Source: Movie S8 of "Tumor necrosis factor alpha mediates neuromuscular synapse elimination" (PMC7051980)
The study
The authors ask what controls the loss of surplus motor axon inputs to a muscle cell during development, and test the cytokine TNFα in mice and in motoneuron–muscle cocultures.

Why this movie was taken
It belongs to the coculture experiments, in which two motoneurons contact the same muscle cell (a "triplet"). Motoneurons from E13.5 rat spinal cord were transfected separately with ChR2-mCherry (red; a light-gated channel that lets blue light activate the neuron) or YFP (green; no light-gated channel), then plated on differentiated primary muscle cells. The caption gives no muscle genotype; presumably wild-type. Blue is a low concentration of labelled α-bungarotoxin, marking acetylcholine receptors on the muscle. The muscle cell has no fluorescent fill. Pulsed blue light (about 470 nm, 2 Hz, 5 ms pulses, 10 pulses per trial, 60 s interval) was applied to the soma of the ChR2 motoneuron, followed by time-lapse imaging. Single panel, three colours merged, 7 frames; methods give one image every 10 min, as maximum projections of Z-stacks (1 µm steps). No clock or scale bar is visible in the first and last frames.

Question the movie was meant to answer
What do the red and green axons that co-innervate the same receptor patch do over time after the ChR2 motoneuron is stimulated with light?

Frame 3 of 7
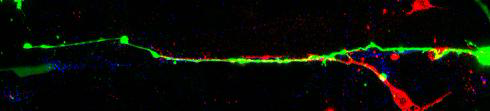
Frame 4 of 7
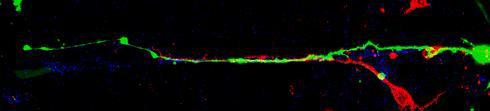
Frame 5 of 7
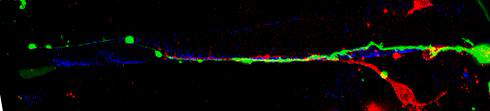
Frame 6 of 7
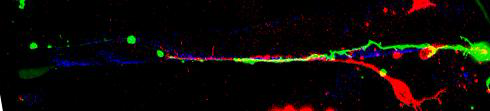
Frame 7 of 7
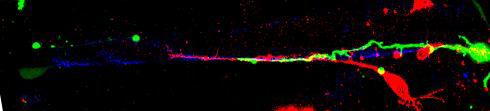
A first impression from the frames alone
The YFP swelling that vanishes is the one at the ChR2 axon tip; the two beyond its visible reach survive. Seen: the threads weaken on both sides of the swellings in frames 5-6. Between frames 6 and 7 only the intermediate swelling disappears. It lies at the visible end of the mCherry axon, and in frame 7 that end shows a ragged, slightly splayed mCherry tip there. The two farther swellings stay bright. Established: retraction from the tip inward, or dying back from the far end, would normally clear distal pieces first. Inference: thread failure may be cell-wide or upstream, while clearance of the remaining swelling may need local contact or engulfment, by the ChR2 tip or an unlabelled cell. With one swelling lost, chance is a strong alternative.

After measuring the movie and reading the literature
Losing axon's end vanishes; broken-off beads remain
In one culture, one of three swellings on the losing nerve fibre vanished together with the thin thread leading back to the main fibre, while two farther swellings, already cut off, stayed bright; why this happened is untested.

This is one event: 1 of 3 swellings on one losing axon in one movie. Its cause is untested; there is no perturbation, Z-stack or second example, and the other three movies opened lack the layout.

Two motor axons share a muscle cell. After the red, light-sensitive neuron is stimulated, the green axon thins into swellings joined by threads. The first reader noted that only the swelling beside the red tip disappears in the last interval, and suggested local clearance there.

The disappearance is real. Green at the swelling falls about 90% between frames 6 and 7, whereas the distal swelling rises 12% and the middle one falls 26%. Overall green is unchanged and other structures stay sharp.

The description was incomplete. The thread and beads joining that swelling to the main green axon disappeared in the same interval. Before that, the two threads beyond it had faded nearly to background (median 22 and 13 in frame 6), while the thread toward the main axon was at 106. Its weakest point was nevertheless low, 24 then 17 in frames 5 and 6, although still above the other two links (15 then 1; 3 then 0). Attachment was therefore stronger, not certain.

My preferred reading, at about even odds, is that the axon broke beyond this swelling, and that the nearer piece then retracted or collapsed as a unit, leaving detached swellings behind. On that view, distal pieces need not clear first. Against it, no movement is captured, the main axon's bright front hardly shifts, and its signal does not clearly rise. In-place break-up of the whole stretch is a serious rival, at about 0.3.

Clearance by the red tip has weak support. All lost pieces lay beside red, and 3 of 3 pieces clearly visible beyond it survived. But red was there from frame 1, the tip did not advance, no green body lies in it, and green touching red along the main stretch mostly persists. Nearness and attachment cannot be separated here.

The source paper reports retraction with bulbs and cites this movie for it; Fig. 5 was viewed, but Fig. S8a could not be opened in two tries. The nearest paper opened, PMC3383738, already describes losing motor axons shedding cytoplasm as they withdraw; PMC12198417 cites the original axosome paper, which was not opened. What remains new is a single two-colour culture example. One-minute imaging with Z-planes, comparing attached and detached swellings near and beyond the red axon, would separate the readings.

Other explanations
1. In-place break-up and loss of the overlapped stretch (swelling, beads, thread) by lysis, muscle or an unlabelled cell; about 0.3. For: beading and weak links before loss, no intermediate position, stationary main front. Against: no engulfing cell is visible or labelled.
2. Local removal favoured by the ChR2 axon or its tip; about 0.08. For: all lost pieces lay on or beside red, 3 of 3 pieces clearly visible beyond it survived. Against: red was there from frame 1; the tip did not advance; no YFP body in red; green on the main stretch adjoining red mostly persists (310 then 287 pixels), so contact is not sufficient.
3. Chance rupture of one of three swellings; about 0.08. The simultaneous thread loss is against an isolated event, but n=1.
4. Focus, drift or codec; about 0.04. The other swellings, red tip and main YFP axon stay sharp in frame 7; a Z-stack would be needed to exclude it.
5. Unseen ChR2 axon reaching the distal swellings: corridor red in frames 6-7 is at most 37, compression level; a very thin axon cannot be excluded.

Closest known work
Nearest opened: PMC3383738 (Turney & Lichtman 2012, passages). Same: a losing motor axon with a bulb tip sheds cytoplasm while appearing to retract, and glia take up the shed material; small disconnected fragments can last up to 10 h after laser cutting. Differs: in vivo mouse NMJ. Left as new: only a two-colour culture example, one event, in which pieces beyond the winner's tip outlast the nearer piece.
PMC12198417 (passages opened): NMJ axon breakdown by bulbs then piecemeal degradation, citing Bishop et al. 2004 (axosome shedding), which is the closest original and was not opened.
PMC7051980 (source, opened): same experiment, retraction with bulbs.
PMC7988174, PMC3897647 (search results only): astrocyte clearance of axon debris in fly; different system.
No search result described a competing axon tip clearing the loser's fragments; open-access titles and abstracts only.

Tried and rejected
Bleaching or scaling: rejected for frames 6-7. YFP inside the red tip: not seen. ChR2 tip arriving just before loss: rejected, present from frame 1. Signal moving into the main axon: not resolved (the 40-px edge sums in a check are not comparable because the frame-7 edge finder jumped to an inner dip at x=264). Firm attachment at frame 6: weakened by a check, probability lowered from 0.65 to 0.5. Red leaking into green: a red cell body gives g/r 0.012, so ordinary bleed-through is small; with a harsh 0.28 correction the frame-6 thread still shows green, with dips. S7 blob counts were too noisy. The automated 'continuous green' and 'red tip' readings in a check were fragile in frames 1-5.

